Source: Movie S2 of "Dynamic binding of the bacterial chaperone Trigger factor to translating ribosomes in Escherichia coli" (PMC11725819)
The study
The authors follow single molecules of Trigger factor, a chaperone that helps new proteins fold at the ribosome, inside living, growing Escherichia coli at 37 °C.

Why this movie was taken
It shows a mutant, TF FRK/AAA-Halo, in which three residues (FRK) of the ribosome-binding motif are replaced by alanines. It is made from a plasmid at leaky level in cells lacking normal Trigger factor. HaloTag carries the dye JFX549, so each white dot is labelled protein; only some of the molecules are labelled. The cells form a small colony on an agarose pad. Middle panel: fluorescence, 5 ms per frame with 3 ms illumination. Bottom: phase contrast, used to find the cells. Top: fluorescence with cell outlines (orange) and computed tracks, whose steps are assigned to state 1 (magenta, slow diffusion) or state 2 (green, fast diffusion). Tracks are recorded only when a cell has a single detected dot. Playback is 10 times slower than reality. Scale bar 1 µm.

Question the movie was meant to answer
How do single molecules of this mutant move within the cells, and to which diffusion state are their steps assigned?

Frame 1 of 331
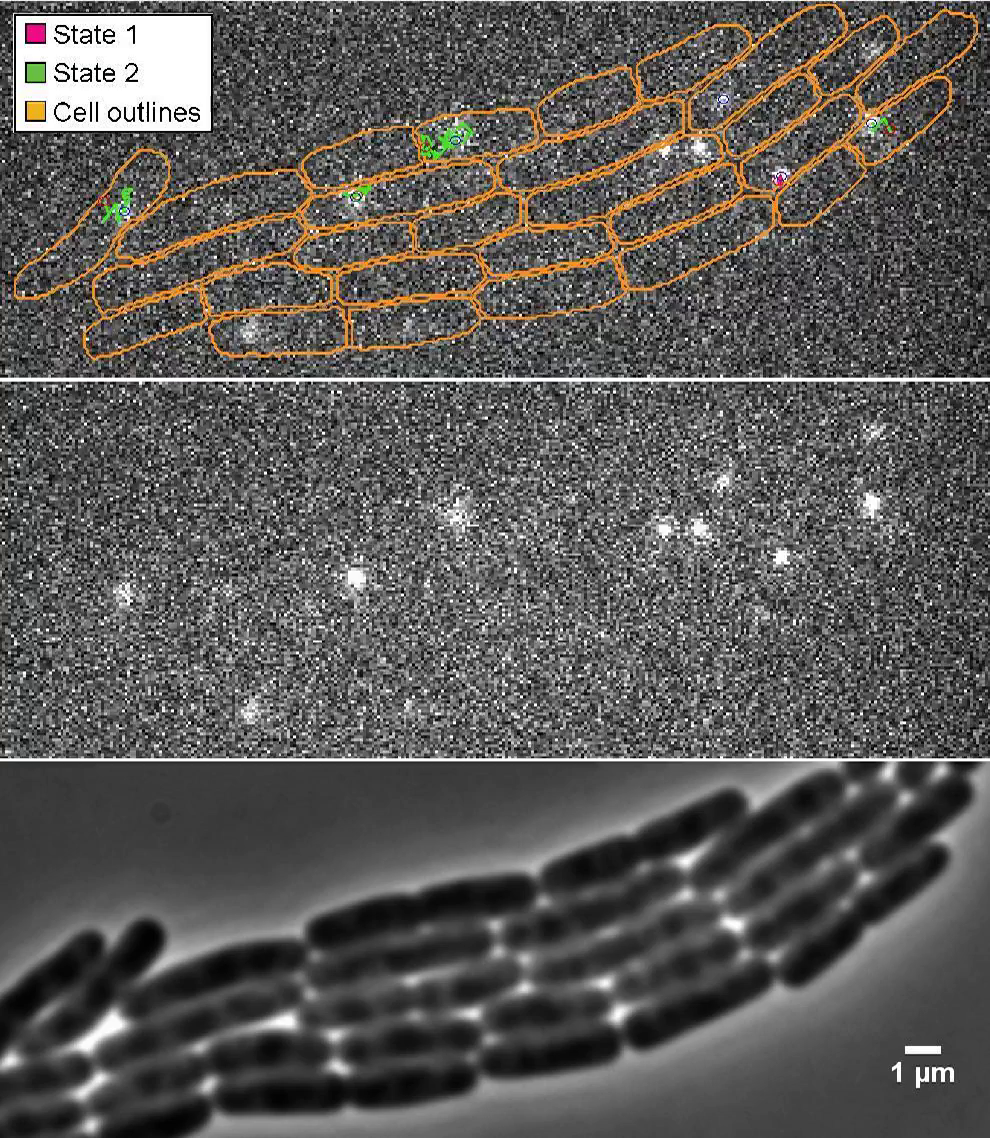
Trigger factor is the chaperone that, in wild-type *E. coli*, docks beside the ribosome's exit tunnel and shields new chains as they emerge. Docking relies on its ribosome-binding motif, and a docked chaperone must move at the slow pace of a ribosome or polysome, whereas a free one of roughly 80 kDa with its HaloTag should cross the cytoplasm much faster. Here the FRK residues of that motif are alanines and no normal Trigger factor competes, so the movie tests how much slow, ribosome-like motion survives without this contact.

The hosts are tightly packed rods in a small colony, some apparently constricting at midcell, as expected of growing cells. Labelled chaperone is sparse: most cells show no dot. Several existing tracks, in separate cells, are almost wholly state 2, and the one in the upper row already spreads over a good part of its cell, as a freely diffusing protein would. Some dots are smeared, probably by movement within the 3 ms exposure, though defocus could also do this. One molecule toward the colony's right end has a tight state 1 track. It may be held by residual ribosome contact, a nascent chain or another large partner; so short a track cannot say which.

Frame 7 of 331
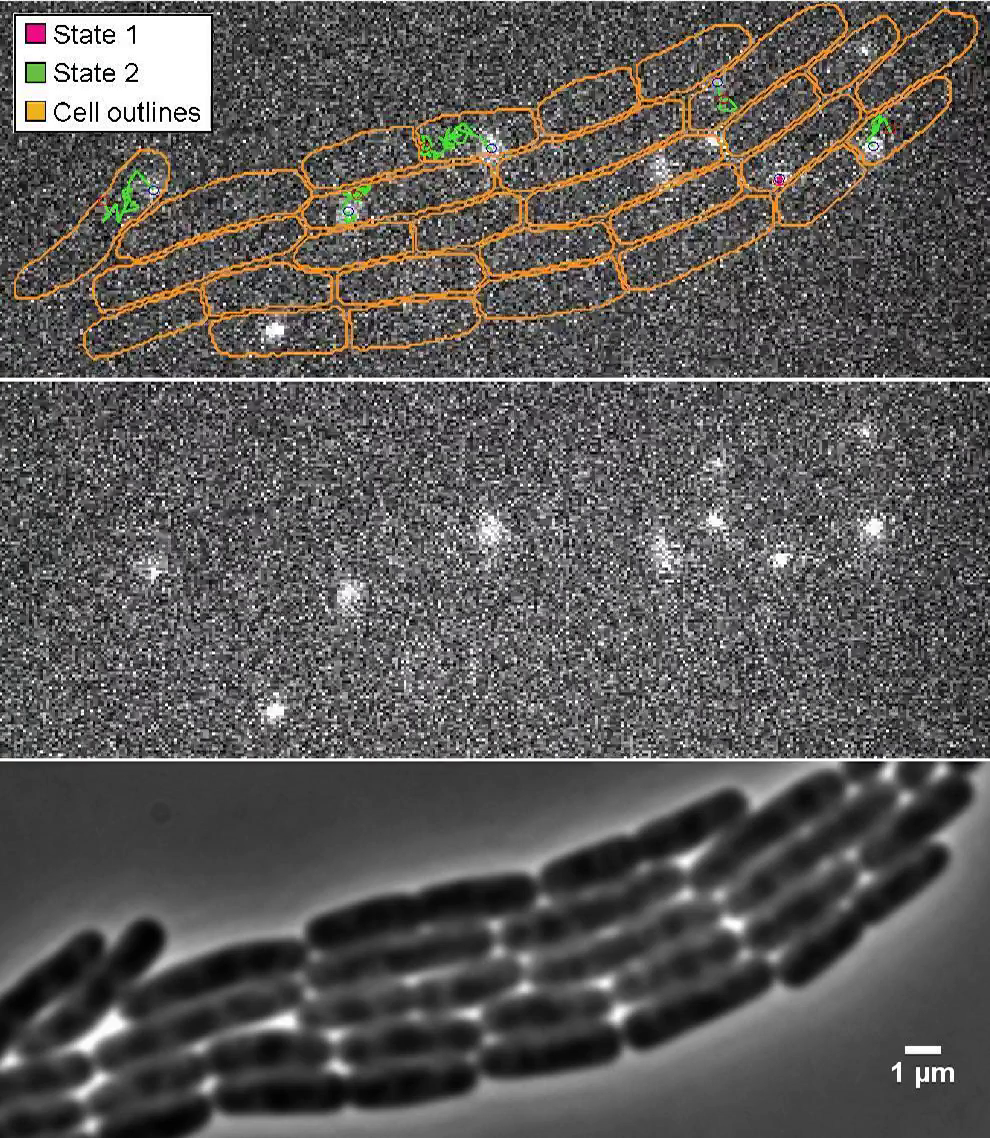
Over about 30 ms of real time, most of the tracked mutant chaperones keep exploring the cytoplasm as free proteins would. The molecules in the upper-row cell and in the isolated cell at the colony's left edge each end roughly 1 µm from where they started, and others shift about half that. All of these added steps are assigned to state 2, as is a newly drawn track near the right end. Such displacements imply a diffusion coefficient of several µm²/s, far too fast for a ribosome-bound protein, so these molecules are probably free or only briefly touching partners.

The state 1 molecule is the useful contrast: it stays within about 0.1 µm, close to localization error, in the same cytoplasm and over the same time. It is therefore probably attached to something large, perhaps a ribosome through a nascent chain, though nonspecific sticking or misfolded protein could look the same. No tracked molecule visibly switches state.

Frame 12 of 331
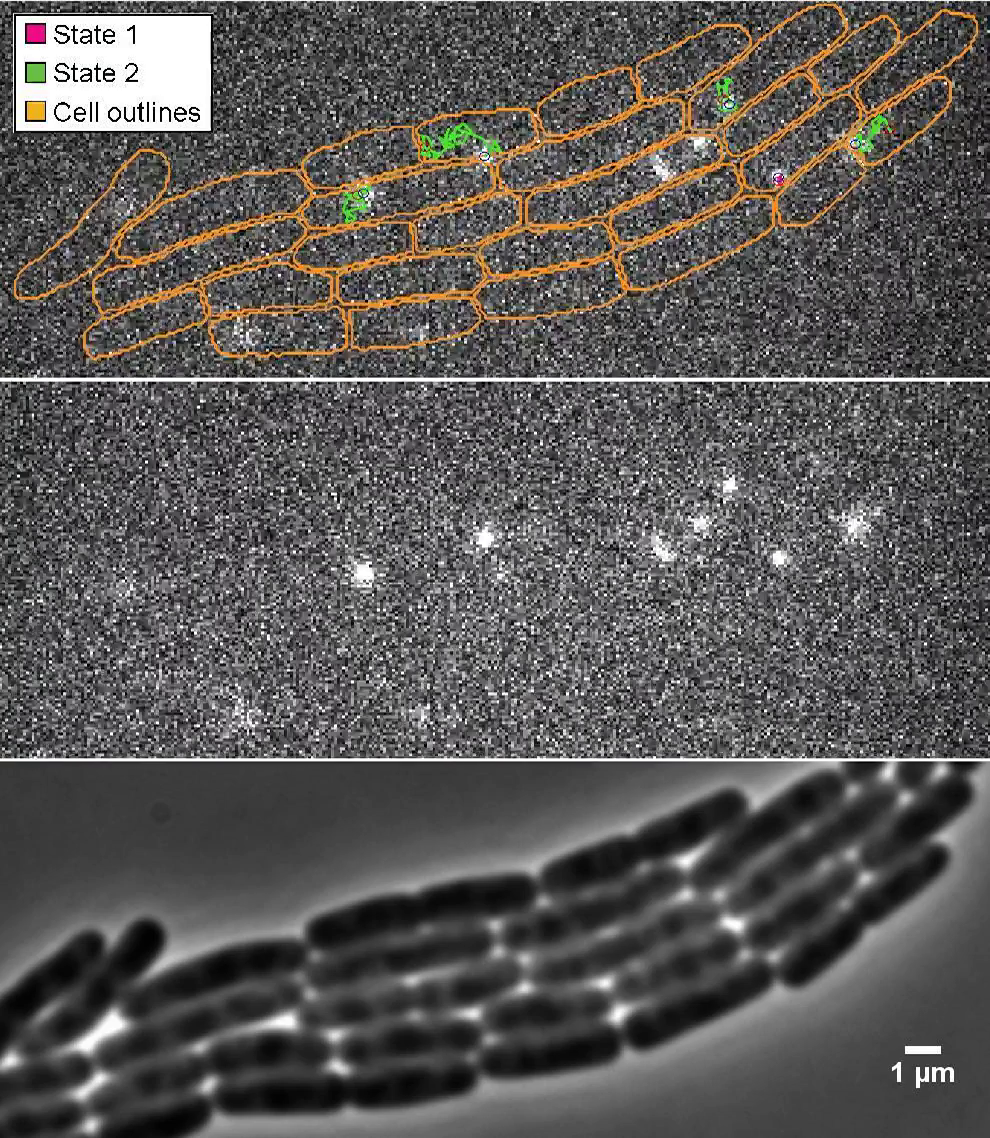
Over roughly another 25 ms, most tracked mutant chaperones keep diffusing as if unattached, and every new step they take is assigned to state 2. Three of them, in the second-row cell and in two cells nearer the colony's right end, finish about 0.5-0.7 µm from where they were. The upper-row molecule ends only about 0.2 µm away but wanders back and forth without settling. A short net shift is therefore no sign of binding, since random motion inside a narrow cell often doubles back.

The state 1 molecule again stays within localization error, now for about 55 ms. That strengthens the case for attachment, but its partner remains unknown.

In the left-edge cell the track ends while a dim, blurred spot is still visible, so the molecule probably left focus or became too faint to detect. One mid-colony cell appears to hold two labelled molecules, explaining why neither is tracked. No tracked molecule switches state.

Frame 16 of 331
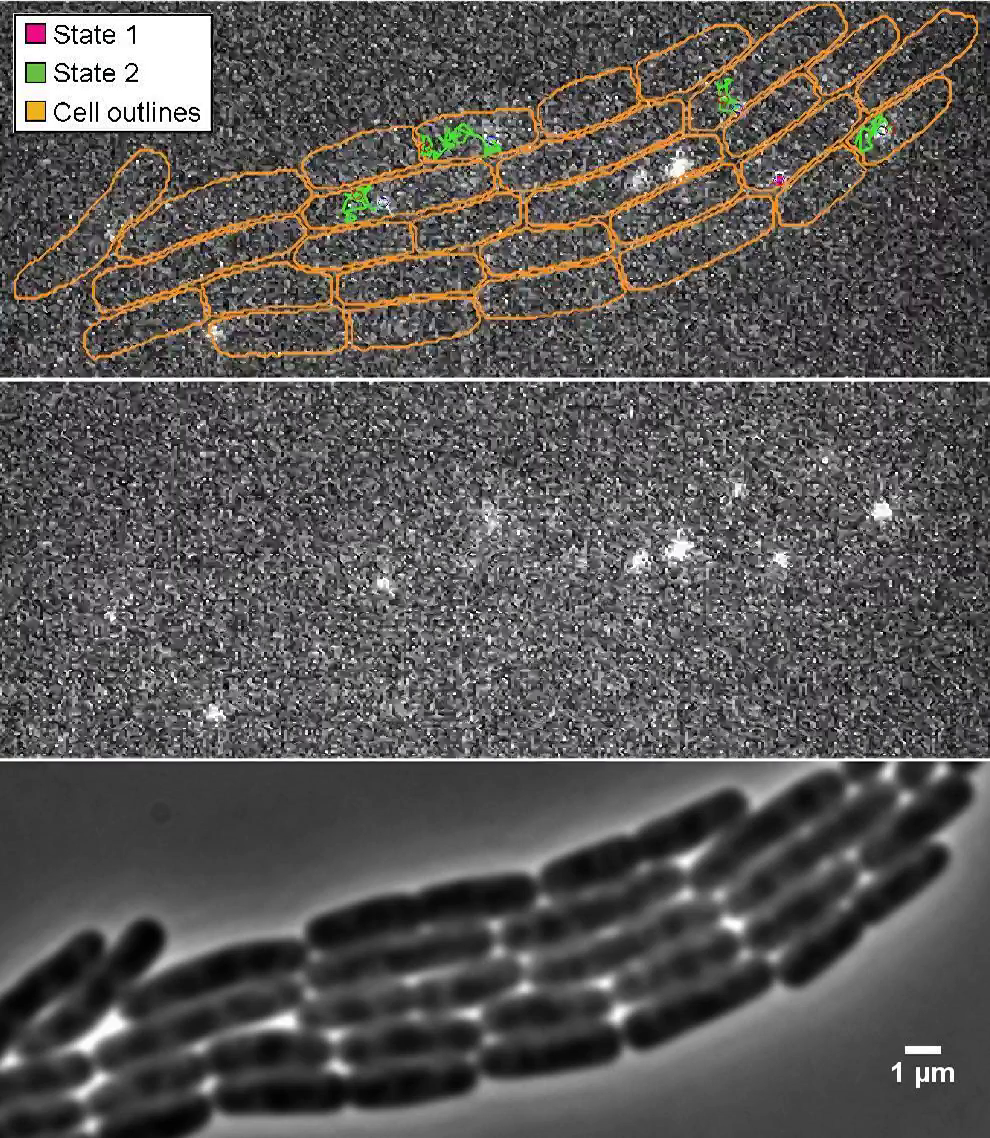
Free diffusion still dominates the mutant chaperone's motion: over this 20 ms all four mobile tracks gain only state 2 steps. The right-end molecule ends about 0.8 µm from its start, the second-row and upper-row ones about 0.6 µm, and the upper-right one only about 0.2 µm. The right-end molecule covers its distance in uneven jumps of roughly 0.2-0.5 µm per 5 ms, as expected of random motion, so a short jump need not mean a brief ribosome contact. In the left-edge cell the blurred molecule is seen again without regaining a track.

The state 1 molecule remains within about 0.1 µm, now for roughly 75 ms. A slowly moving polysome could look nearly this still over so short a time, so ribosome attachment remains possible but unproven.

The mid-colony cell clearly holds two labelled molecules. They close to about 0.7 µm, then separate to about 1.1 µm; both move so far between exposures that their identities could be swapped, which shows why such cells are left untracked. No tracked molecule switches state.

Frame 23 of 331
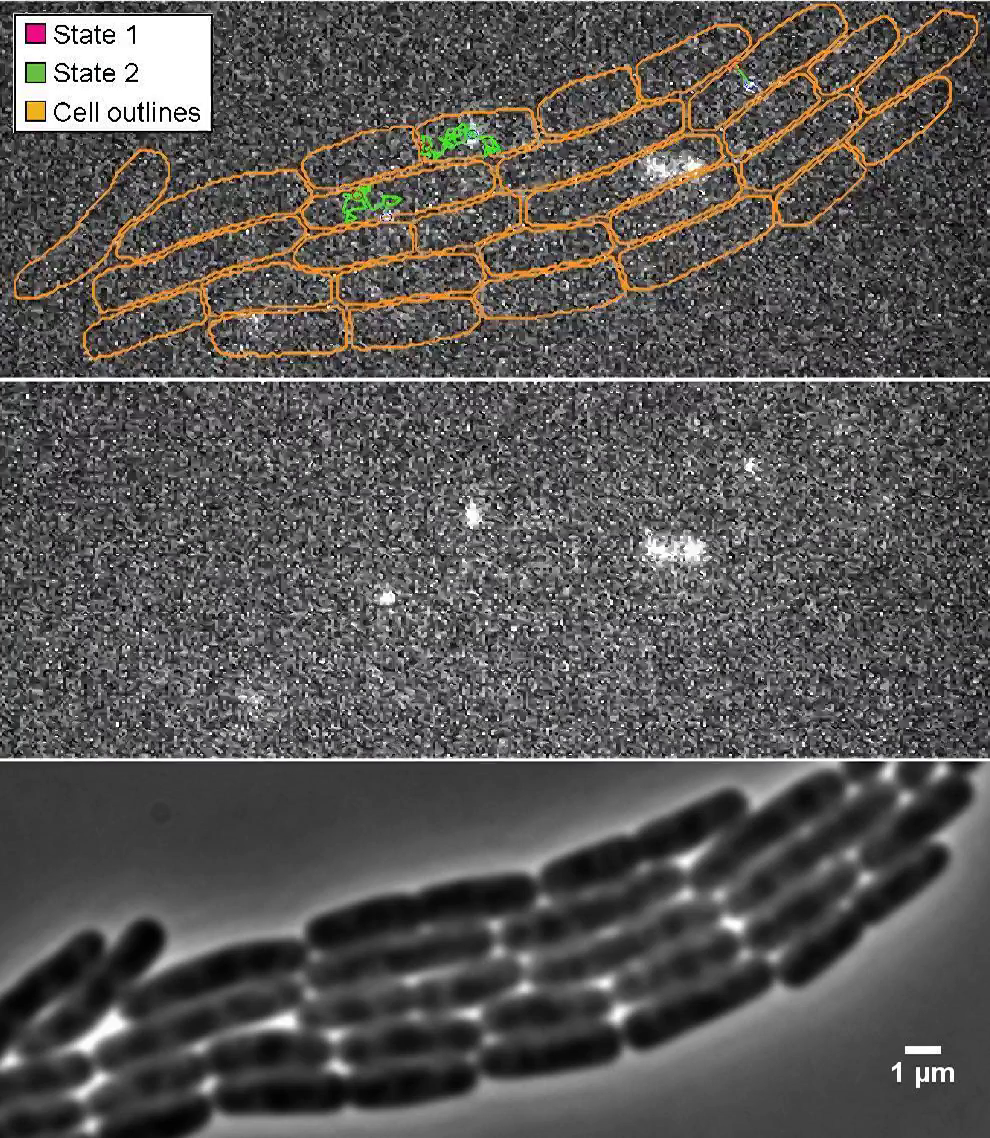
The only slow, state 1 chaperone vanishes from the record after one more stationary exposure, between one 5 ms frame and the next. It keeps its brightness and place until then, and no mobile dot follows nearby, so its dye probably bleached or blinked; release followed by rapid escape from focus is less likely but not excluded. Its roughly 80 ms of confinement is therefore a minimum attachment time, not a measured release.

The surviving mutant chaperones still diffuse freely. The upper-row molecule ends about 0.5 µm away and the second-row one about 0.35 µm after doubling back, all in state 2. The right-end molecule dims over two exposures before its track ends, fitting departure from focus, although bleaching is possible. In the upper right cell one track ends, then a new state 2 track starts about 25 ms later. This is probably the same molecule returning to focus, since fast diffusion breaks one molecule's path into fragments. The mid-colony pair remains untracked. No switch between states is recorded.

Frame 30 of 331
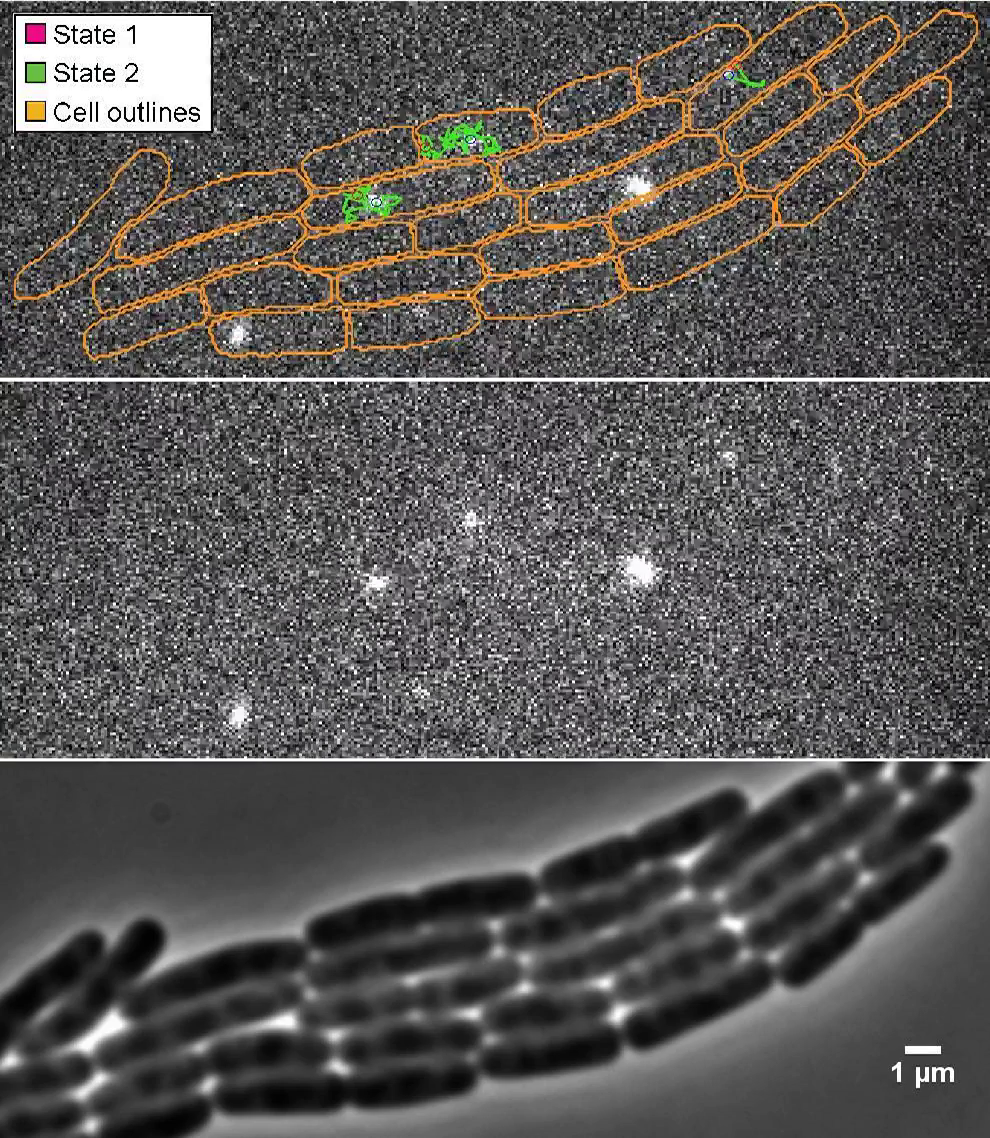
Free diffusion still dominates the mutant chaperone's motion: over this 35 ms all added steps are state 2, no state 1 molecule replaces the lost one, and no switch is recorded. The upper-row molecule finishes within about 0.2 µm of its start after wandering about 0.5 µm, and the second-row one ends about 0.5 µm away. The upper-right molecule drifts one way, then reverses by about 0.6 µm in a single 5 ms step, too far for ribosome-bound protein.

In the bottom row toward the colony's left, a faint chaperone becomes a sharp dot, probably by moving into focus. It makes jumps of about 0.7 µm, so it too is probably free, although no track assigns it a state.

The mid-colony pair converges into one bright, often elongated patch and stays nearly merged for about 25 ms. Two molecules overlapping within the resolution limit would look like this. Trigger factor dimerises in vitro, but a chance meeting, or loss of one molecule by the end, is equally possible.

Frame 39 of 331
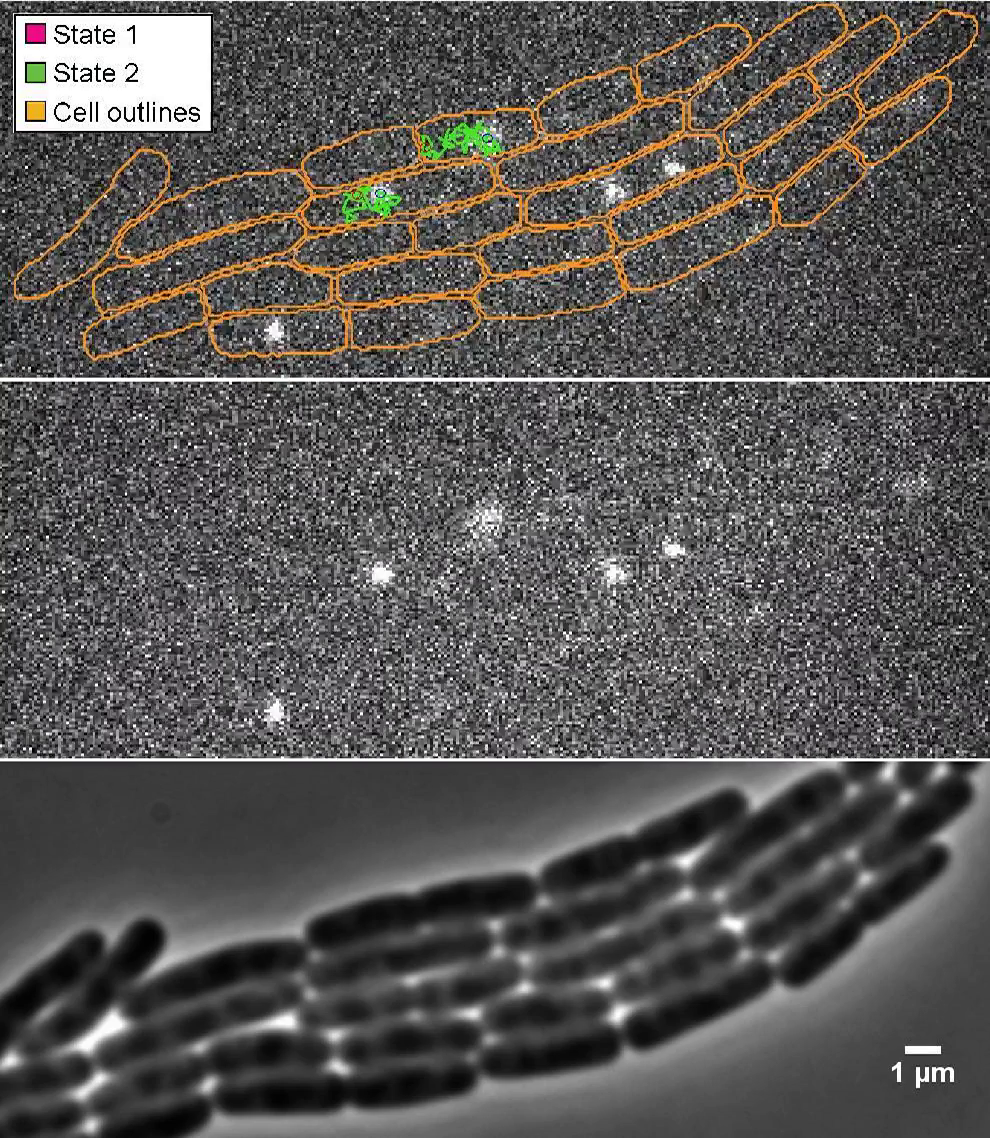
The pair in the mid-colony cell comes apart, so its merging looks like two freely moving chaperones passing each other and not a lasting complex. The merged patch splits into two lobes within 5 ms, and by the end of this 45 ms the molecules are about 1.8 µm apart. Both dyes therefore survived, which rules out the loss of one molecule suggested earlier. A fleeting dimer remains possible, but overlap by chance is enough to explain the meeting.

The upper-row molecule finishes about 0.5 µm from its start and the second-row one only about 0.25 µm, yet every new step is state 2, with no switch. The upper-row molecule becomes broad and diffuse, probably from leaving focus or moving during the exposure.

The untracked bottom-row chaperone shifts about 1 µm, then lingers within roughly 0.3 µm while its image alternates between diffuse and sharp. It is probably still moving in depth, so lingering in projection does not establish binding. The upper-right molecule's track ends as its signal fades, again consistent with defocus.

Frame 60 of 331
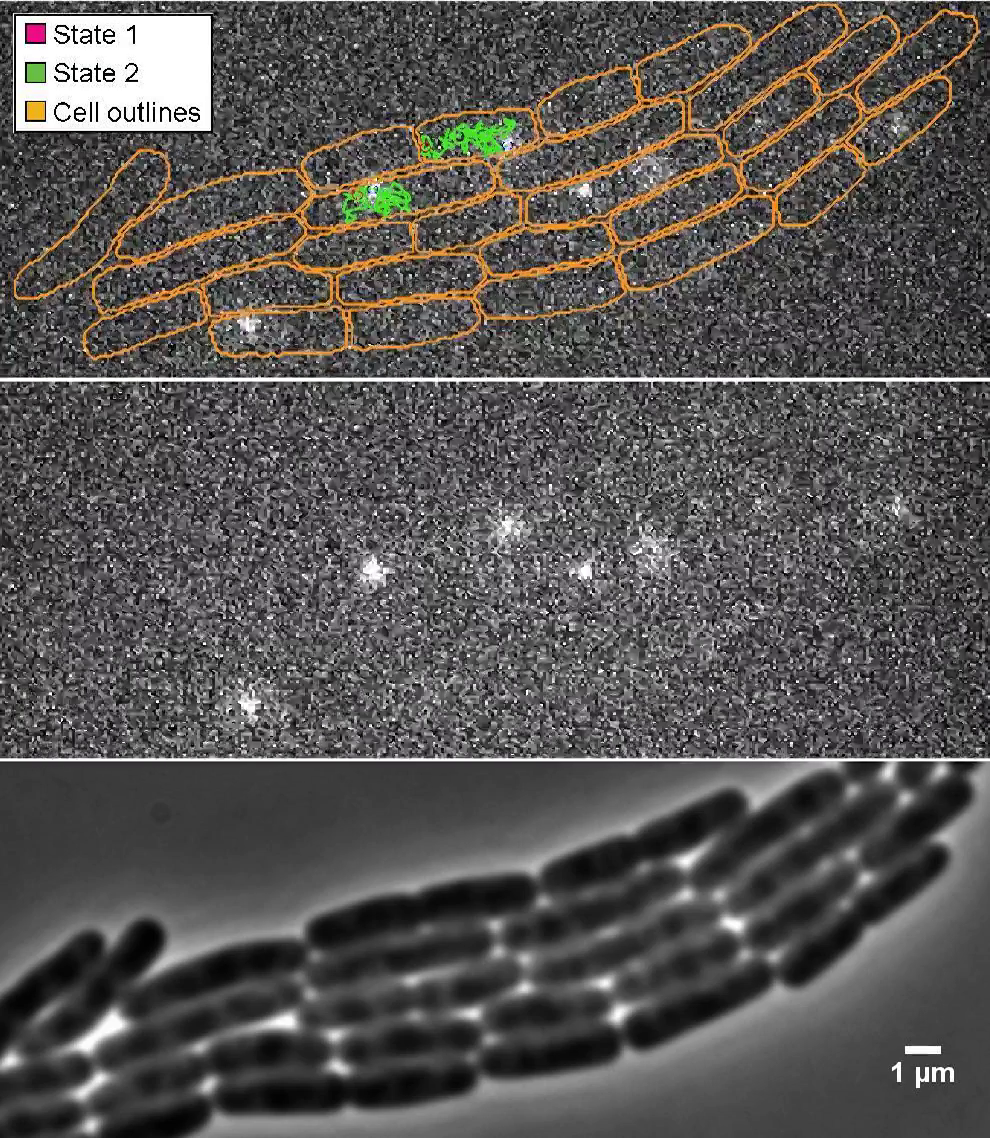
Over about 105 ms the mutant chaperones keep behaving as free cytoplasmic protein: all displayed tracks are state 2, with no state 1 molecule and no switch. The upper-row molecule's accumulated path now covers roughly 2.7 µm, most of its cell's length. The second-row molecule has explored only about 2 µm of a longer cell, which random motion over some 300 ms could explain without an anchor.

The mid-colony pair comes close again, overlaps in some exposures, then parts to about 2 µm. Repeated meeting and separation in one narrow cell favours chance encounters over a stable dimer, though brief contacts cannot be excluded.

In the bottom row the untracked chaperone moves back and forth over about 1.5 µm and across the cell's width, so its earlier lingering was probably not lasting attachment. In the right-end cell, where a track was lost earlier, a faint, diffuse molecule sharpens, gains a short state 2 track, then blurs after the track ends. It may be the same right-end molecule back in focus, in which case its dye had not bleached, or another molecule in that cell. The upper-right molecule is not a candidate, since it was in a different cell. Either way, fast molecules passing through focus yield short records.

